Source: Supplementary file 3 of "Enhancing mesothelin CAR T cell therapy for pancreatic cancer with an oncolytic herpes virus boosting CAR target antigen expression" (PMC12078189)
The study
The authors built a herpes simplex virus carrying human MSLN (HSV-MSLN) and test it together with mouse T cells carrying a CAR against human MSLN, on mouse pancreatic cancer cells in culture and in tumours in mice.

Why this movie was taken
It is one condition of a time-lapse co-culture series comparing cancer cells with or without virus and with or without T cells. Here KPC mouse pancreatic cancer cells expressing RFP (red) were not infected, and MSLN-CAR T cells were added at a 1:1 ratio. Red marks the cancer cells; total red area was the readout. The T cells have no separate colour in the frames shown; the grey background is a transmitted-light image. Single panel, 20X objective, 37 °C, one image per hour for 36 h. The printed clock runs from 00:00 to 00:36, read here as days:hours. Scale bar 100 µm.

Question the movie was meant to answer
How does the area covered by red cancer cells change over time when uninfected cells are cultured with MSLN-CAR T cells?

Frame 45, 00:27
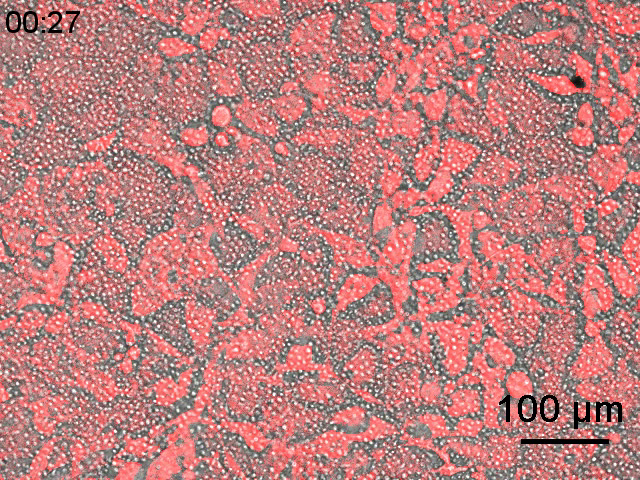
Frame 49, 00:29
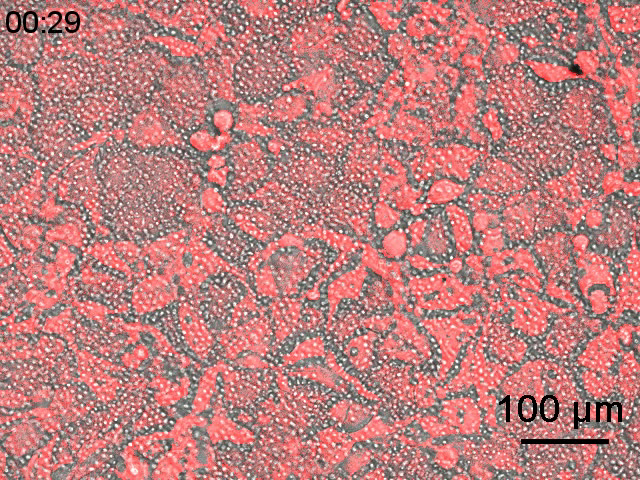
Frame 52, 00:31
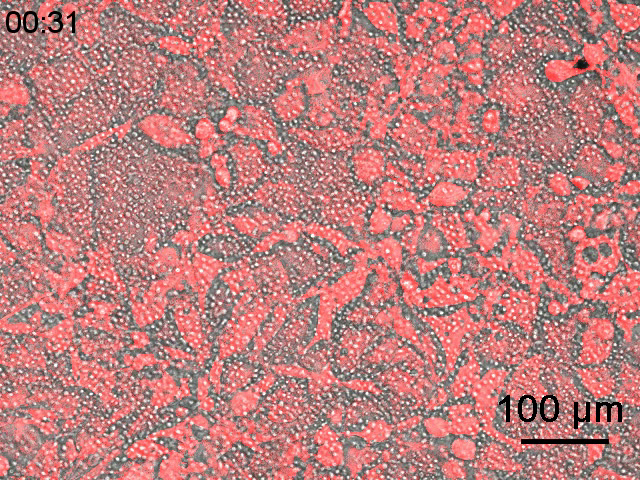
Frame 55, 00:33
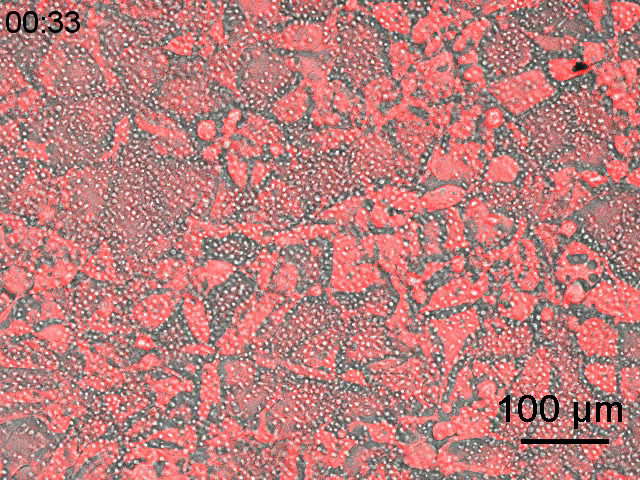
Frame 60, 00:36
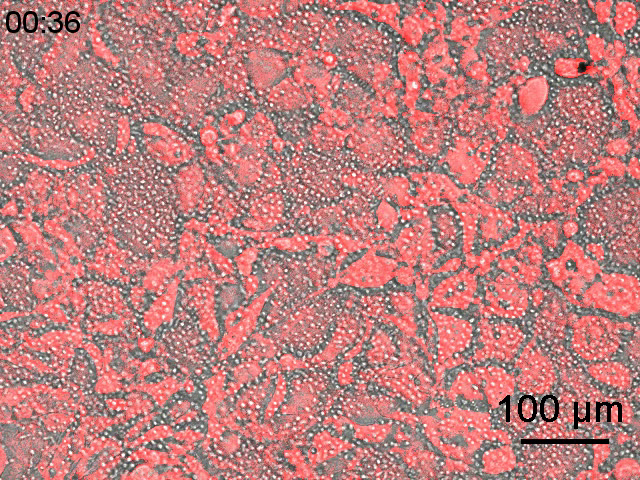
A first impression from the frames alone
A living cancer cell forms, rearranges and nearly closes 20 µm RFP-free spaces beside a smooth RFP-positive body. Seen: a crescent around a rounded RFP-positive body (frames 48-49), a round space by frame 51, two side by side at frame 52, one wide opening with smaller ones at frames 54-55, then one small hole by frame 60. The cell keeps strong RFP and stays spread, which argues against lysis. Established: in entosis the inner cell lies in a large vacuole. Inference: the options are cell-in-cell entry, giant vacuoles, or openings through a thin cell that T cells occupy and that later reseal. T-cell-like texture inside the spaces, and their merging and splitting, favour openings, possibly made by T cells pushing through the sheet. The background does not predict any of these.

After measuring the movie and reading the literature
Short-lived round holes in one cancer cell
In one patch of red cancer cell cytoplasm (1 site followed in this movie), round holes of about 11-20 µm appeared, split or joined and shrank over six hours, and similar but simpler holes occur without T cells, so the movie cannot say whether they are vacuoles, gaps between cells or T cell entry.

The decisive tests cannot be run on this movie: it has no depth, no T cell label and no membrane label. What follows is one site.

What is seen. Among uninfected KPC-RFP cells with CAR T cells, a rounded red body with a thin dark crescent is present at 26 h, and the crescent widens at 29 h. At 30 h a separate round hole, 19 µm across, lies above it. Two holes sit side by side at 31 h, then a bilobed and an elongated one, shrinking to 17, 15 and 11 µm by 36 h. In 7 of 7 hourly images the inside is at background red and the rim is bright, so the patch is not lysing. Repeated frames do not explain it.

What is uncertain. Crescent and hole are separate, the body is never shown enclosed, and a straight ridge at 32-34 h may be a border between two cells. One cell, or two enclosing a gap, is undecided.

Are T cells the cause? Untested. Texture in the hole is weaker than in most nearby T cell-bearing gaps in 6 of 7 images. At 33, 35 and 36 h it is above that of typical red areas, and at 36 h a bright round object is inside. T cells cover the field, so chance overlap is possible.

Other movies. In the control with neither virus nor T cells, both small sites followed show a round RFP-free space of 17-18 µm; one is gone an hour later, though it was clean in only one image and measured red the hour before. With virus and mock T cells, one hole grew from a dot, opened sideways and later appeared as two. These sites were hand-picked and are simpler or differ in treatment. They show that an RFP-free round space does not require T cells; they do not show that the same mechanism is at work. Census counts are no rates. Two movies were not searched fully.

Judgement. Transient vacuole or enclosed gap, about 60%; T cell entry, about 20%; entosis-like, about 10%; artefact or other, about 10%.

Source and literature. The passages searched, Fig. 3 and the supplement text report total red area and no holes. The nearest opened paper shows immune cells in expanding tumour-cell vacuoles. Lymphocytes inside pancreatic cancer cells are known in tissue, and transient tumour cell-in-cell structures were reported absent in pancreatic tumours. What is left is a single, unexplained sequence.

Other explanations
1. T cell entry: T cells in vacuoles (emperipolesis) or openings made by T cells. About 20%. For: T cell-sized discs by eye at f55, f57, f59 and a bright one at f60; texture above the red-area median at f55, f59, f60; dot-like objects in the mock-T hole at f44-47. Against: texture below most T cell-bearing gaps in 6 of 7 images; T cells blanket the field, so chance overlap is expected; the mock-T hole looked smooth before dots appeared; RFP-free holes occur without T cells. Whether T cells cause the holes was not tested.
2. Entosis-like tumour cell in tumour cell. About 10%. For: half-moon space around a rounded body, f44-f49. Against: the body protrudes at the edge, is never shown enclosed, and the main hole is separate and RFP-free. A rounded neighbour, possibly mitotic, fits as well; no division was traced.
3. Display artefact from focus or haze reduction. About 5%. For: the authors apply haze reduction before measuring; it may empty thin regions. Against: outlines and ridges match in the green (transmitted-light) channel and persist for hours.
4. Lysis or CAR killing, or other. About 5%. Against: rim RFP is kept to the end and the authors state that the target antigen is absent.

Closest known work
Nearest opened: PMC3824662 (keyword passages). Immune cells inside tumour cells lie in a vacuole that expands rapidly to form a trench, and can be released. Same: tumour cell, immune cell, large vacuole. Differs: verified internalization, mostly NK92 in human lines. Left as new here: only one unlabelled site where a hole seems to split, join and shrink; internalization is not shown.
PMC9489212 (keyword passages): transient tumour-in-tumour structures induced by T cells. Differs: confocal, tumour-reactive or allogeneic T cells; reports that pancreatic tumours did not generate them, against an entosis-like reading.
PMC7576137 (keyword passages): lymphocytes inside tumour cells in human pancreatic cancer. Same: tumour type. Differs: fixed tissue.
Not opened, abstracts only: PMC5490010 and PMC10959525 (transcellular tunnels in endothelium); PMC3118192 and PMC4329815 (giant macropinosome vacuoles); PMC7563411 (entosis review).

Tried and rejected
Duplicate frames: 37 real time points, 7 of them with the main hole.
Loss of RFP: rejected, rim 106-120 throughout.
Census as a rate test: strict hits main 12, control 19, mock-T 5. Many are gaps or RFP-dim neighbours, so these are not rates, but they show no excess in this movie. The detector recovered the target at f50 and f59 but missed it at the other hours; the other main hits were viewed only as single frames. An earlier version printed nothing, and the looser census was cut off before three movies.
Texture as a T cell test: mixed, weaker than most gaps in 6 of 7 images, above typical red areas at f55, f59 and f60.
Earlier draft statements withdrawn: hole size up to 23 µm (joint fit of two holes); only f60 stands out; splitting seen only in this movie.

